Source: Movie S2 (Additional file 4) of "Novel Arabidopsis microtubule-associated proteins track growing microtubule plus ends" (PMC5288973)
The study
The authors study GPT1 and GPT2, two homologous proteins of unknown function, GPT2 having earlier been isolated from Arabidopsis cultured cells as a putative microtubule-associated protein. They tag them with GFP and film them in living plant cells to examine their localization and dynamics.

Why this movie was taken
It is part of the basic description of GPT2 in interphase cells, in seedlings not described as mutant. It shows cotyledon epidermis of a transgenic Arabidopsis seedling. Magenta is mCherry-TUB6 (tagged β-tubulin 6), which labels cortical microtubules; green is GPT2-GFP, expressed under its own regulatory sequences. Where the two overlap, the merge looks white. There is one merged panel, imaged by spinning disk confocal microscopy. The two colours were taken one after the other, so they are slightly offset in time. The methods give 2 s between images for interphase cells; no clock is printed. Scale bar 5 µm.

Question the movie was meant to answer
Where is GPT2-GFP relative to the cortical microtubules, and does its distribution change over time as the microtubules change?

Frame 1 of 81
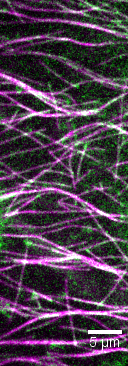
The outer cortex of a cotyledon epidermal cell carries a flat microtubule array held against the plasma membrane. Other work shows that such arrays have no centrosome: γ-tubulin complexes nucleate new microtubules mostly on existing ones, plus ends grow and shrink, minus ends slowly lose subunits, and shallow encounters zip neighbours into bundles that guide cellulose deposition. Proteins bound along the lattice or at its ends can tune each of these steps, and the experiment asks whether GPT2, of unknown function, stays with microtubules as they turn over.

At the start the array is well populated but only partly aligned. Thick, gently curved mCherry-TUB6 bundles run roughly parallel, while thinner strands, probably single microtubules or small bundles, cross them obliquely or steeply. GPT2-GFP already lies along many of these, so it associates with interphase microtubules, but unevenly: some stretches and crossings carry strong GPT2 signal, while others are nearly tubulin-only. Speckled GFP between filaments could be a cytoplasmic pool or detector noise. In the close-up, a GPT2-rich patch beside an oblique microtubule, where a short strand departs, extends beyond the tubulin signal; it could mark a branch, an end or a cytoplasmic accumulation. One frame cannot distinguish growing from shrinking ends, so whether GPT2 favours either remains open.

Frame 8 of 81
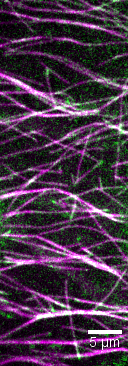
Individual microtubules are growing and shrinking while the main bundles hold their places, and GPT2 treats the two states differently. Over about 14 s, steep microtubules beside the upper thick bundle and at the bottom of the field lengthen by roughly 2 µm (about 8-9 µm/min), carrying GPT2-GFP at their advancing tips; the lower one's opposite end stays put with little GPT2. At the central V, a short oblique arm already present at the start lengthens by about 1.6 µm with GPT2 toward its tip. Meanwhile the V's tubulin-dominated left arm shortens toward its base, and a steep strand at lower left loses its GPT2-rich upper end, then collapses rapidly.

The GPT2 patch I left unexplained stays in place for about 10 s and then fades, so it was not a simple advancing end; a branch site or cytoplasmic accumulation remains possible. Beside it the oblique bundle's own end advances by about 2.4 µm, GPT2-rich, and a GPT2-rich branch appears nearly 2 µm along, growing to the next bundle. GPT2 therefore probably favours growing plus ends, alongside weaker lattice binding, although sequential capture could exaggerate how far its signal leads tubulin.

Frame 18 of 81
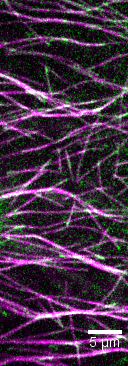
The array is renewing itself by starting microtubules at several local sites, and GPT2-GFP marks the new ends almost from birth. A stub at the V's base regrows by about 3.5 µm in 20 s, roughly 10 µm/min, through rescue or fresh nucleation. Beside it, a short, steep, GPT2-rich strand appears at the end of a thin strand and lengthens only upward, crossing an oblique microtubule without stopping. Later a branch leaves the thick bundle below, its GPT2-rich tip leading.

In both steep microtubules the GPT2-rich region moves with the advancing end while older lattice becomes tubulin-dominated, strengthening the plus-end reading and suggesting that GPT2 exchanges or is lost as lattice ages. A thin, GPT2-poor strand above the bundle retracts and vanishes within about 10 s, consistent with catastrophe. Whether GPT2 promotes growth or merely recognises growing ends remains open. The main bundles keep their places and patchy GPT2, but not all their members: an end retreats down the thick bundle's descending flank, which loses about a quarter of its tubulin.

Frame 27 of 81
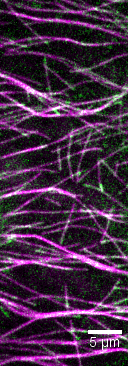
Collisions now shape how newly grown microtubules behave, and GPT2-GFP follows each change. The branch from the thick bundle extends about 2 µm in 10 s (roughly 12 µm/min), then nearly stops where it meets the V, yet its end stays GPT2-rich for some 8 s. GPT2 may therefore tolerate a pause, or gather at the crossing. The V's regrown arm, now a long steep rod, reaches the oblique bundle above and bows slightly; its lattice is now tubulin-dominated. Below the thick bundle, another steep microtubule grows downward by almost 3 µm at 8-10 µm/min with GPT2 at its tip.

To the left, a GPT2-tipped strand reverses: it retracts about 2.5 µm within 10 s, and its shortening end is tubulin-dominated, as expected if catastrophe removes GPT2's preferred site. This within-one-strand switch strengthens the growing-end reading, while the paused end hints that elongation may not be strictly required. Bundles also turn over. On the thick bundle's descending flank, a GPT2-rich stretch lasts until about frame 25, then GPT2 and tubulin drop together within a few seconds, leaving that flank clearly thinner.

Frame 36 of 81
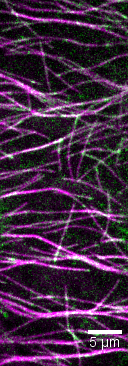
Steep microtubules are now growing across bundles instead of stopping at them, and GPT2-GFP stays concentrated toward most of their advancing ends. The rod that met the oblique bundle passes through it and adds about 2 µm in 16 s, reaching the thick bundle above with a GPT2-rich tip while its older lattice is mostly mCherry-TUB6. Two downward-growing microtubules likewise cross thick bundles at roughly 8-10 µm/min. Crossing is common at steep encounters in other cortical arrays; here it shows that contact alone neither stops growth nor strips GPT2.

Near the inverted V's apex, a GPT2-rich end advances obliquely by about 2 µm in 12 s to meet a steep neighbour. A short link below the upper thick bundle thins and nearly disappears, so loss continues alongside growth. GPT2 also brightens where a short steep strand meets the oblique bundle, then this patch shifts slightly along it. That could be zippering or another end growing within the bundle; the overlap prevents a choice.

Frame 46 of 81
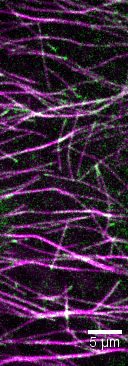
Growth along bundles and growth across them are now both visible, and they settle the GPT2 patch I left undecided. Two ends were involved. One extends the oblique bundle's thick part by about 2 µm in 10 s, then halts where the steep rod crosses; this stretch turns from GPT2-rich to tubulin-dominated as it stops. The other belongs to the short steep strand, which emerges across the bundle and climbs at about 8 µm/min behind a GPT2-rich tip. The rod itself crosses the lower strand of the thick bundle, but no end appears beyond the upper one.

Near the top, a steep microtubule lingers at a thin strand with a GPT2 spot at its tip, then crosses. Lower down, one that had grown downward loses about 2 µm from its trailing end in two quick steps within 10 s, then holds, while its leading end gains roughly 1 µm. That resembles treadmilling, but far exceeds usual minus-end loss (about 1.4 µm/min in cotyledon cells, PMC5443160), so the end was probably released, perhaps by severing. The shrinking end carries little GPT2, again distinguishing it from growing tips.

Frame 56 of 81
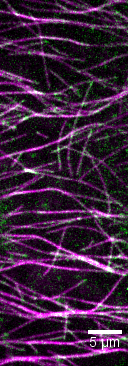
Branching, zippering and bundle loss now occur within micrometres of each other. A GPT2-tipped branch from the oblique bundle grows about 2.4 µm in 14 s, roughly 10 µm/min, into a thin strand below. Both signals then intensify and elongate along that strand, suggesting zippering. Beside its base, a GPT2 spot on the bundle becomes a short branch leaving at about 40°, the angle typical of branching nucleation elsewhere (PMC8211667). It reaches the first branch, slows for only about 4 s, then crosses and gains roughly 1 µm, with GPT2 bright around the crossing.

The steep rod clears the thick bundle, extending about 3.5 µm beyond. That bundle's upper strand meanwhile breaks down unevenly: one half loses about half its tubulin and more of its GPT2 within 20 s, while the other only thins. Above the oblique bundle, a thin, tubulin-dominated strand abruptly loses about 3 µm from one end within 8 s while the other stays fixed. This may reflect severing or catastrophe. The isolated remnant then stops shrinking as a GPT2 spot appears on its shortened end, an early sign of rescue.

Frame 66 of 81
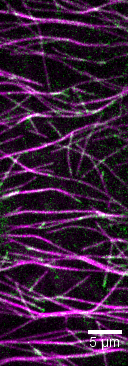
Tubulin lost from old microtubules is offset by new ends, and even a small fragment can seed growth. The isolated remnant above the oblique bundle gains two GPT2-tipped arms. One reaches the bundle above after about 2 µm in 16 s, roughly 8 µm/min; branching nucleation plus rescue could give this fork. Beside it, the short steep strand's upper part collapses, and a GPT2-rich strand then leaves the same crossing at a new angle, so fresh nucleation fits better than simple rescue. The lower part vanishes by the end.

In the lower field at left, another steep microtubule opens a gap near bundle crossings, then loses its upper part, while its lower end advances about 3 µm at 9 µm/min with GPT2 at the tip. Severing is likely. The long rod also loses everything beyond the oblique bundle within about 4 s. Its middle stretch vanishes before the part above, and far faster than plus-end shrinkage in other cotyledon cells (18.7 µm/min, PMC5443160), so it probably broke up or lifted off the cortex. At the V, the straighter steep arm gains about 1.3 µm over 10 s behind a GPT2-rich tip, then becomes tubulin-dominated.

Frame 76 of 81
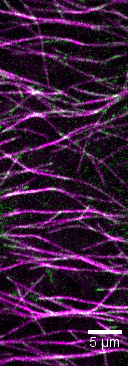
Microtubules here are switching between growth and collapse, and a steep microtubule crossing the lower thick bundle at right shows GPT2 leaving before its loss. Its lower end, which had been advancing with a GPT2-rich tip, becomes tubulin-dominated within about 4 s while barely moving, then shrinks; the microtubule is gone within 12 s. The long rod's lower remainder also disappears, losing over 5 µm from its upper end in about 14 s. That speed suggests plus-end depolymerization.

At lower left, the microtubule that had lost its upper part keeps growing, about 3 µm in 20 s or roughly 10 µm/min, crossing several neighbours with GPT2 toward its tip. Its opposite end recedes only slightly and carries little GPT2, as expected for slow minus-end loss. A severed piece can therefore survive and treadmill. Nearby, a GPT2-rich end peels from a bundle at a shallow angle at about 8 µm/min, with mCherry-TUB6 appearing behind it. This could be shallow branching or an older end leaving the bundle. Another GPT2-tipped microtubule joins a thick bundle, probably by zippering.

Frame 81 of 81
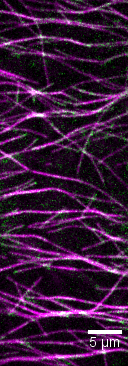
New ends keep emerging in the array, and GPT2-GFP marks them. A GPT2-rich arm leaves the oblique bundle at a shallow angle and advances about 1.3 µm in 6 s. A neighbouring strand pauses, then gains roughly 1 µm with GPT2 at its tip, and a short GPT2-rich strand climbs across a lower bundle. On a thin strand between bundles, a GPT2 patch moves about 1.3 µm in 10 s (8 µm/min) and fades, probably an end growing along older lattice.

Near the lower oblique bundle, an end pauses for a few seconds with weak GPT2 and then advances again as GPT2 returns, though drifting cytoplasmic GFP blurs the detail; GPT2 loss need not mean catastrophe. One short strand complicates the plus-end reading: it shrinks from its bundle side while a GPT2 spot lingers at the stationary free end, perhaps a paused plus end after severing, though a minus end is possible.

Overall, GPT2 follows microtubule turnover, favouring growing ends and recent lattice, with patchy bundle binding. Whether it drives growth remains untested here.

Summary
The cortical array keeps its overall layout while its microtubules turn over, and GPT2-GFP redistributes as they do. At the start, gently curved bundles and thinner crossing strands already carry patchy GPT2. Within 14 s, steep microtubules lengthen with GPT2 at their advancing tips while GPT2-poor strands shrink. By 34 s, new microtubules arise at local sites and along bundles, GPT2-rich almost from first appearance. Most tracked ends advance at roughly 7-12 µm/min, leaving tubulin-dominated lattice behind. Bundles are not fixed: by about 55 s one thick bundle's flank has lost nearly half its tubulin.

From about 50 to 90 s, growing ends meet neighbours and pause, cross or run along them. From about 90 to 130 s, branching, probable zippering and probable severing accompany local losses, including much of one half of a bundle strand. Between about 128 and 144 s, the long steep rod, which had grown through several bundles, disappears, while a severed fragment at lower left keeps growing. New GPT2-tipped strands still emerge at 160 s. Renewal probably combines branching nucleation, plus-end dynamics, rescue and release of older ends, although nucleation complexes and severing enzymes were not labelled.

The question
The movie answers the localization question clearly: GPT2-GFP lies along cortical microtubules, unevenly, with patches on bundles and enrichment toward many growing ends (frames 1, 18, 46). It also shows redistribution. At four tracked growing ends, the GPT2-to-tubulin signal ratio near the tip was about 1.3-2.5 times that of the lattice behind; at six shrinking ends it was equal or lower (0.7-1.0). The strand that reverses before frame 27 and the steep one that loses GPT2 around frames 67-68, just before collapsing, are the best evidence.

The mechanism is only partly answered. Polarity is inferred from behaviour, sequential capture blurs GPT2's exact position at the tip, and bundle overlap hides single lattices. GFP falls by about 60% across the movie against about a quarter for mCherry, probably mostly bleaching, so GPT2 levels compare fairly only within a frame. The movie cannot show whether GPT2 alters dynamics.

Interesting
First, GPT2 occupies a stretch behind the growing tip and then declines, so it may recognise young lattice, perhaps its nucleotide state, or dissociate slowly. I am fairly confident of the pattern, not the cause. In the companion eb1 triple-mutant movie GPT2-GFP still decorates cortical filaments, so filament binding does not need EB1; without a tubulin channel, tip enrichment there is harder to judge. Simultaneous two-colour kymographs, FRAP, and purified GPT2 on GMPCPP- versus GDP-lattices would separate the possibilities.

Second, one nearly stopped end keeps GPT2 (frame 27), another loses it during a pause of about 4 s and then shrinks (frames 67-72), and a third pauses with weak GPT2 and probably resumes (frame 81). GPT2 might stabilise pauses, or slow growth might go unresolved. Confidence is low. Faster imaging could relate GPT2 intensity to time until catastrophe, compared with gpt1 gpt2 mutants if available.

Third, GPT2 marks new branches very early, and some older ends are lost much faster than usual minus-end shrinkage after apparent release (frames 46-66). GPT2 might act near nucleation or severing sites, or simply bind the growth that follows. Early marking is fairly secure; a role is speculative. Co-imaging with γ-tubulin complex markers and katanin, and filming in a katanin mutant, would test it.

